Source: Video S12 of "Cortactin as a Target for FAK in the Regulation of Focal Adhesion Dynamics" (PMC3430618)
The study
The authors use FAK-null mouse embryo fibroblasts stably reconstituted with normal or mutated GFP-tagged focal adhesion kinase (FAK), and test how FAK and the actin-binding adaptor protein cortactin relate to focal adhesion dynamics and cell movement.

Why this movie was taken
It belongs to a set in which cells with different GFP-FAK versions are transfected with different RFP-cortactin versions. Here FAK is A712/713 (two prolines changed to alanine in proline-rich region 2, an SH3-domain binding site) and cortactin is 3YE (three tyrosine phosphorylation sites changed to glutamic acid, a potential phospho-mimic). Green is GFP-FAK, used as a marker of focal adhesions; red is RFP-cortactin 3YE. Single two-colour panel. Cells were on fibronectin-coated glass, serum starved, then given growth medium with 50 ng/ml EGF; mitomycin-C blocked division. Spinning disc confocal, 60X, one frame every 2 min for 1 h. No clock or scale bar is visible in the supplied frames.

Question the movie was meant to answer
In cells with this FAK mutant, where is cortactin 3YE, how long do individual focal adhesions last, and how does the cell move?

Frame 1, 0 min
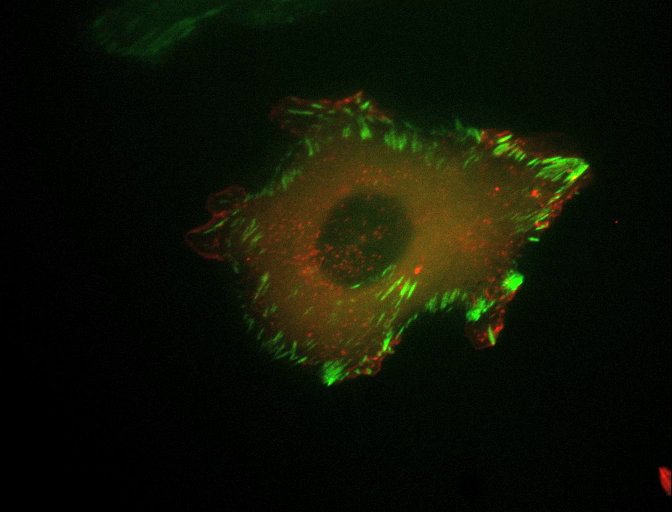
The system is a fibroblast gripping fibronectin. Its integrins cluster into focal adhesions that couple the matrix to contractile actin bundles, while Arp2/3-driven branched actin pushes the membrane forward. To crawl, the cell must build adhesions under new protrusions and dismantle older ones. FAK helps drive that turnover, and cortactin binds and stabilises branched actin. In this cell FAK's second proline-rich region cannot properly dock SH3 domains, cortactin's SH3 domain being one candidate partner. Cortactin 3YE meanwhile imitates constant tyrosine phosphorylation, so the test is whether the phospho-mimic can support adhesion turnover and movement despite the FAK mutation.

At the start the cell is well spread but has no single front. GFP-FAK still reaches adhesions, marking streaks around nearly the whole periphery, dense clusters at the right-hand corner and lower lobes, and a few long streaks beside the nucleus. Cortactin 3YE lines the thin margins of several separate lobes, probably sites of branched actin assembly, and forms small puncta in the cell body, possibly actin-coated vesicles. It mostly lies beside or beyond the adhesions rather than filling them. Both proteins are also diffuse in the cytoplasm. Adhesion lifetime and net movement cannot be judged from one frame.

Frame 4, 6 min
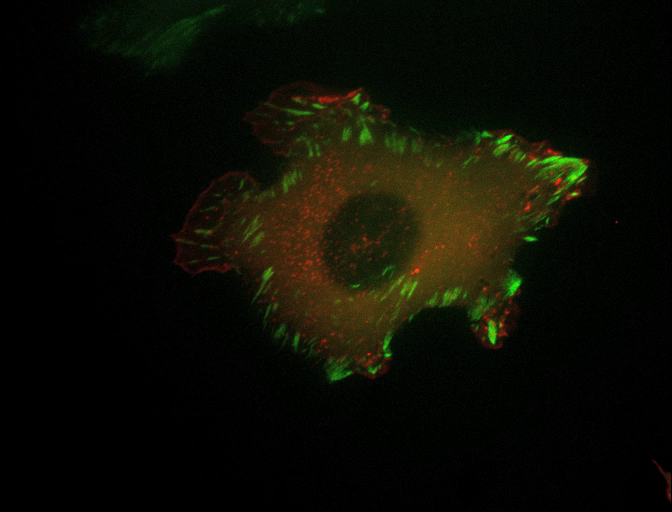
The cell is now putting most of its protrusion into the side left of the nucleus, where two neighbouring lobes have opened into broad lamellipodia. Cortactin 3YE follows their advancing rims, consistent with branched actin assembly pushing the membrane. The side lobe gains most of its reach in the first 4 min and then nearly stalls at its tip, while the upper lobe is still spreading, its thin new margin passing beyond an earlier cortactin-rich ridge.

Behind the side lobe's rim, short radial GFP-FAK streaks have appeared, so the mutant FAK still joins newly formed adhesions. The older streaks at its base persist, as do those beside the nucleus and at the right-hand corner. The lower-right lobe swaps its grip: the dense cluster at its base fades while the single streak at its tip grows. Because the two change in opposite directions side by side, bleaching or focus cannot explain both, and the base cluster is probably disassembling as the tip adhesion matures.

The lower-left margin has drawn in slightly, but the opposite corner stays anchored, so this is reshaping rather than clear translocation. The cortactin puncta rearrange between frames, which fits mobile or short-lived vesicles.

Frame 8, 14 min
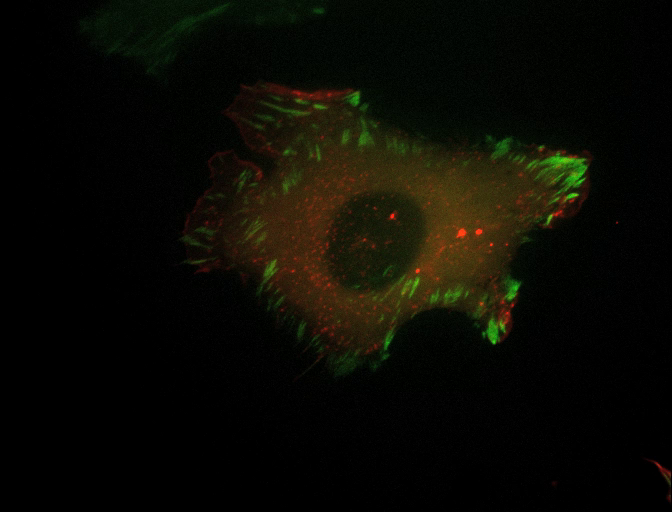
The cell is turning over some adhesions while holding others, and it still has not moved as a whole. The upper lobe keeps advancing slowly, with cortactin 3YE banded along its rim and GFP-FAK streaks behind it now longer and more aligned, as expected if contractile actin is loading them. The side lobe's tip has pulled back slightly, leaving adhesions at its ragged edge, while its upper margin extends. A thin new margin also opens beneath the right-hand corner, so protrusions still compete.

An isolated adhesion below that corner fades progressively and is almost gone by 14 min while nearby ones stay bright, supporting real disassembly. The flank between the upper lobe and the corner lets go more widely: its row of adhesions shrinks to less than half its earlier extent and its margin draws in. The lower lobe loses its cortactin-rich ruffle and its adhesions dim, with a thin process probably left by retraction. Adhesions beside the nucleus have lasted all 14 min.

Large cortactin bodies lacking concentrated GFP-FAK build up beside the nucleus from 8 min. They may be actin-coated endosomes, though aggregates are possible; unlike the smaller puncta, they persist for minutes.

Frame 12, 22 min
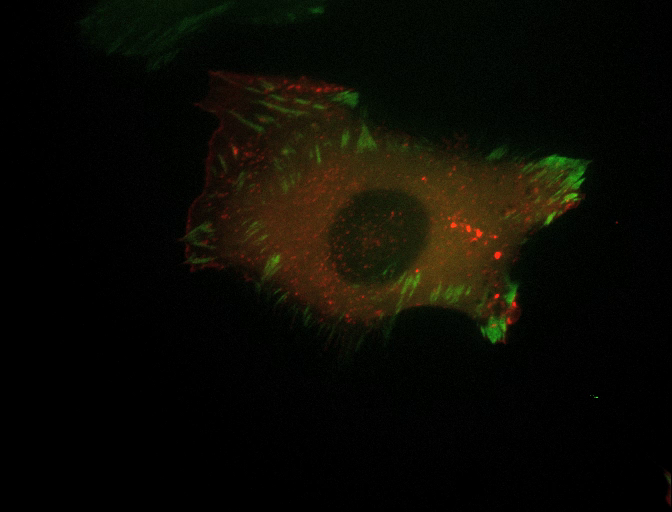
The cell is becoming more polarised: its two competing protrusions have joined into one broad front. The cleft between the upper and side lobes narrows, is mostly closed by 18 min, and by 20 min cortactin 3YE lines a nearly continuous rim across it, so branched actin probably filled the gap. Bright cortactin spots at the former cleft may be ruffles or internalised membrane. The upper lobe's outer corner keeps advancing while several GFP-FAK streaks behind it hold position, as expected of anchored adhesions.

Opposite this front, the lower lobe retracts. Its adhesions shrink to faint radial streaks, more than general dimming explains. The margin beneath the right-hand corner also withdraws, but that corner's dense adhesions remain. Adhesions beside the nucleus have now lasted 22 min. Since the start the nucleus has drifted about a seventh of its diameter away from the new front, so the cell body is not yet following the protrusion.

The large cortactin bodies regroup into a chain, and one over the nucleus appears double at 20 min, then is largely lost. This favours dynamic vesicles over inert aggregates, although movement out of focus is possible.

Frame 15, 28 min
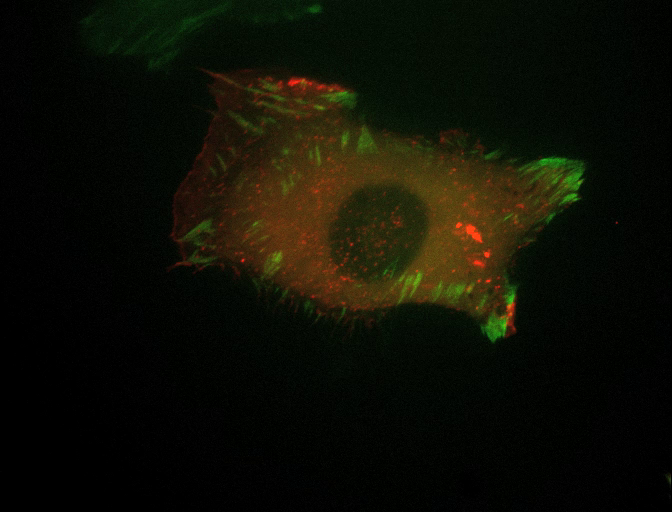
The cell is strengthening its single front, but its grip elsewhere still keeps it from translocating. Branched actin probably drives the thin margin outward beside the former side-lobe tip: the cortactin 3YE rim passes beyond GFP-FAK adhesions that stay in place, then nearly stalls by 28 min. No clear new adhesions appear in this margin, which may be why the advance is not yet consolidated. The upper corner bulges at 26 min, then draws back to a spike, while cortactin condenses along the neighbouring edge, probably in a ruffle. The flank above the nucleus also ruffles, with a ragged cortactin-rich fringe from about 22 min, but it gains no ground.

The lower lobe continues to withdraw, its faint radial adhesions shortening toward the cell body. Both right-hand attachments remain dense, however, and several adhesions beside the nucleus have now lasted 28 min, so turnover is strongly local. The nucleus has hardly moved.

The large cortactin bodies gather into a tighter cluster. Clustering or fusion of actin-coated endosomes would fit, but growing aggregates remain possible.

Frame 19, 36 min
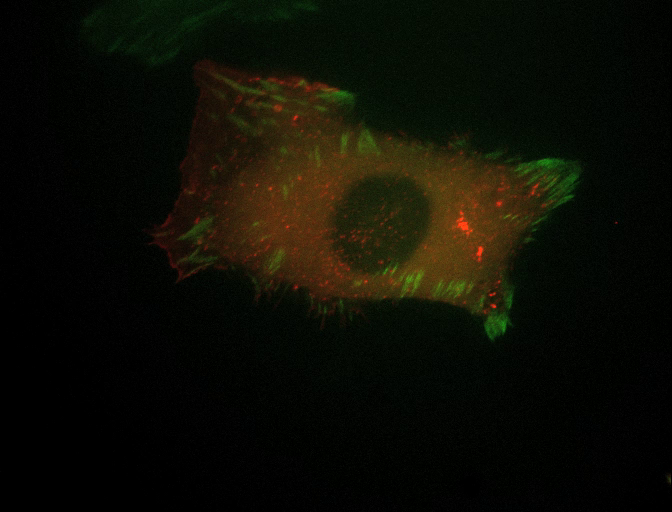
The cell advances its broad front unevenly: protrusion concentrates at the two ends while the lower part of the margin between them stalls, so the front becomes concave. Cortactin 3YE outlines a web between the side-lobe spikes at 30 min; the tip then pushes outward until about 34 min before largely stopping. The upper corner also widens. GFP-FAK adhesions behind the tip stay put, with no clear new ones in the extension, so contractile tension may be matching actin assembly.

Beside the lower-right adhesions, a cortactin-rich edge folds inward and is replaced by puncta inside the margin by 34–36 min. Ruffle collapse, perhaps with membrane uptake, is likely. The large bodies separate and regroup too, favouring dynamic endosomes over steadily growing aggregates.

The lower lobe withdraws further, leaving cortactin-bearing retraction fibres. Some streaks behind the front fade, possibly with bleaching, but adhesions beside the nucleus have now lasted 36 min. With both right-hand attachments still holding, the nucleus moves about a tenth of its diameter toward the upper flank, not toward the broad front.

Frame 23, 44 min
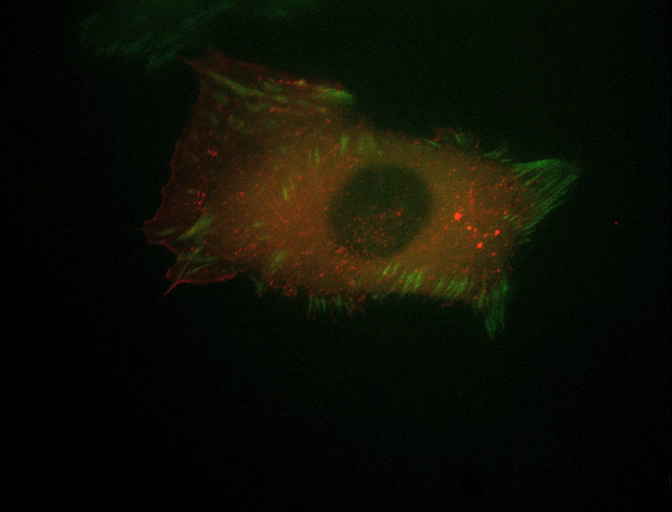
The cell is renewing its broad front while one of its rear attachments starts to let go. The lower half of the concave margin advances by 44 min with cortactin 3YE along its rim, and a thin web fills in below the side lobe, as branched actin assembly would do, so the stall at 36 min was a pause. The GFP-FAK streaks behind stay in place, while a faint streak closer to the tip may be a new adhesion. Under the cell body behind the front, a patch of short streaks has condensed into one compact streak that brightens about twofold against its surroundings, so adhesions here still mature.

At the rear, the lower-right attachment changes from a compact block into narrow, tapering streaks, most clearly from 40 min. It loses about two-thirds of its GFP-FAK contrast in 8 min, against about one-third for the adhesions below the nucleus, so it is probably disassembling under tension although strands still hold the margin. A patch above the nucleus also dims while the streak beside it does not, so that loss is local too. The nucleus shifts about an eighth of its diameter away from the adhesions below it, which have now lasted 44 min.

The flank above the nucleus throws out a small cortactin-edged fold at 38 min that collapses, leaving short GFP-FAK streaks. The large cortactin bodies disperse into separate round spots, further favouring endosomes over rigid aggregates.

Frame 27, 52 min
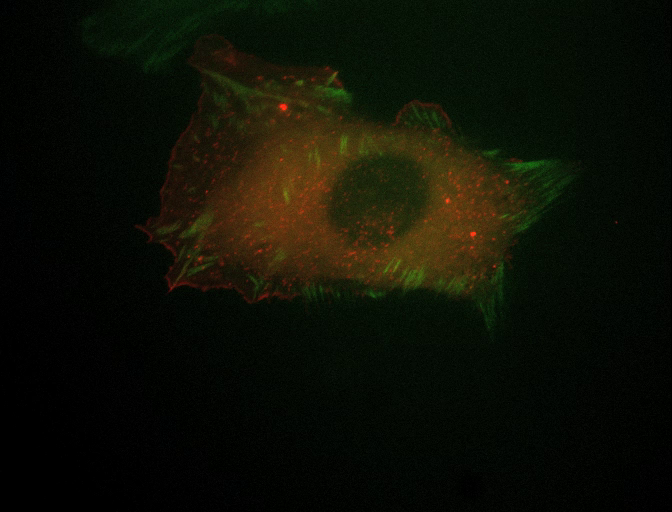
The cell is losing focus as a crawler: a flank above the nucleus that had only ruffled now becomes a second front while the old one still extends. A small cortactin 3YE ruffle here at 44 min becomes a rounded lamellipodium by 48 min, as branched actin assembly would produce, then mainly widens and edges toward the upper lobe. The short GFP-FAK streaks left by the earlier fold disappear by about 50 min, and longer, more numerous radial streaks form behind the new rim, so the mutant FAK still joins young adhesions and probably helps anchor the lobe.

The upper corner rounds outward after 48 min. At the other end of the upper lobe a new adhesion forms from 48 min with cortactin at its outer end, an exception to their usual separation. A thin cortactin-edged web spreads along the lower margin around formerly exposed streaks, and a small adhesion brightens there by 50 min, so the earlier withdrawal of this edge has partly reversed.

The lower-right attachment is thin and dim but faint strands hold, as does the right-hand corner. The nucleus shifts a little further toward the new lobe, yet adhesions beside it have lasted 52 min. Protrusion therefore continues without full rear release. The large cortactin bodies merge by 48 min and separate again, favouring mobile endosomes.

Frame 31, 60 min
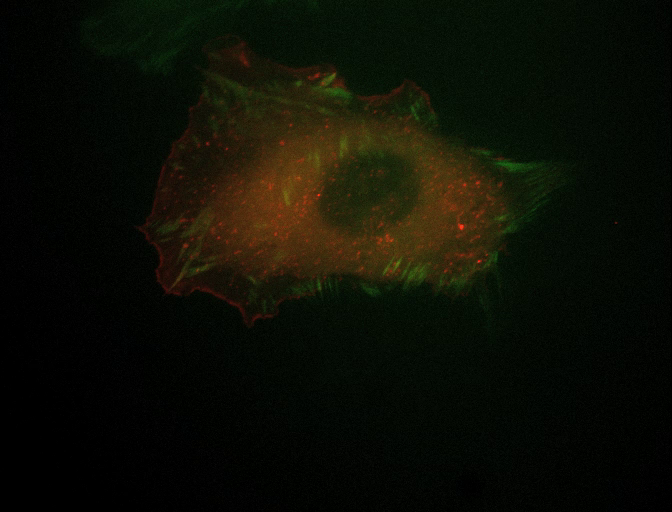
The cell nearly completes one rear release that began earlier, while branched actin fills the gaps between its protrusions. The flank lobe shifts toward the upper lobe: its far side retracts, losing GFP-FAK streaks. From 56 min a cortactin 3YE-lined web spreads along its other side, nearly bridging the cleft by 60 min. The lower-margin lobe advances steadily, and the notch between the side-lobe spikes partly fills.

At the rear, the lower-right attachment fades to faint traces, far more than the adhesions below the nucleus do, so disassembly rather than bleaching is the likelier cause. The right-hand corner thins and the cell body edge draws in beside it. The nucleus moves modestly toward the broad front, probably pulled by contractile actin.

Several adhesion groups beside the nucleus have nevertheless lasted the full hour, though not as fixed points: those below it and those on its opposite side have both slid toward the cell centre, as expected of adhesions under inward contractile pull. Cortactin 3YE therefore reaches active margins and mobile puncta, but this cell mostly reshapes: its outline centre moves only about 0.6 of a nuclear diameter in the hour. One cell cannot show which mutation is responsible.

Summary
This fibroblast crawls by balancing branched-actin protrusion against integrin adhesions that anchor the cell and must be released behind it. At first several lobes compete, each rimmed by cortactin 3YE. Over the first 20 min the upper and side lobes spread and join into one broad front, where mutant GFP-FAK enters new adhesions. The flank above the nucleus and the lower lobe lose most of their adhesions by about 22 min and draw in, so the cell becomes more polarised. The right-hand corner and lower-right attachment still hold, probably resisting contractile pull, and the nucleus at first drifts slightly away from the front.

The front becomes concave by 36 min and advances again by 44 min. It then competes with a flank lobe that ruffles from about 22 min, opens by 48 min and has shifted toward the upper lobe by 60 min. After 28 min the nucleus shifts about 0.4 of its diameter, mainly toward the upper flank and only late toward the front. The lower-right attachment stretches into streaks from about 36 min, loses most of its GFP-FAK by 44 min and is nearly gone at 60 min, while the right-hand corner thins. Rear release is therefore slow and partial, and the cell reshapes more than it travels.

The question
The movie answers partly. Cortactin 3YE lines protruding rims and marks ruffles and puncta, mostly beside or beyond adhesions (0, 14 and 60 min). Elsewhere a four-site phospho-mimic of cortactin bound FAK more weakly than normal cortactin (PMC3245448), which would fit, but this movie does not measure binding. Adhesion lifetimes vary widely. One isolated adhesion is almost gone by 14 min and the lower-lobe cluster by about 22 min, whereas several groups beside the nucleus last from 0 to 60 min while sliding inward. Theirs are minimum lifetimes, and fading makes other end points uncertain. The outline centre moves about 0.6 of a nuclear diameter in the hour; true speed cannot be given without a scale bar. In companion movies, one cell each, a cell with normal FAK and 3YE moved almost entirely off its starting area, whereas one with this FAK mutant and normal cortactin stayed largely in place. The cell here falls between them, but single cells cannot show whether 3YE changes turnover or movement in this mutant.

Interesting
1. One large cortactin body sits at the nuclear edge from the start; most build up beside the nucleus from 8 min, regroup and separate, are most extensive at about 20–38 min and are sparse after 48 min. They may be actin-coated endosomes carrying EGF receptor or integrin; confidence is moderate, because overexpression aggregates remain possible. Labelled EGF, endosome markers and FRAP would test this.

2. Some adhesions near the original front persist under the cell body after the margin advances, one patch condensing into a brighter streak (28–46 min), while lower-lobe adhesions vanish. Persisting groups on opposite sides of the cell slide toward its centre. Elsewhere, local myosin-driven traction caused such sliding before disassembly (PMC11217342); here sliding and survival go together, so local tension or maturation may set their fate. The contrast is clear but its cause is a guess; staining for tensin and paxillin, traction microscopy and local myosin inhibition would help.

3. The upper corner nears a neighbouring cell by 44 min; by 60 min its pointed tip has drawn back slightly and a rounded lobe extends beside it. Contact may redirect protrusion, but confidence is low because true contact is not resolved. Membrane labelling and comparison of isolated and colliding cells could test this.

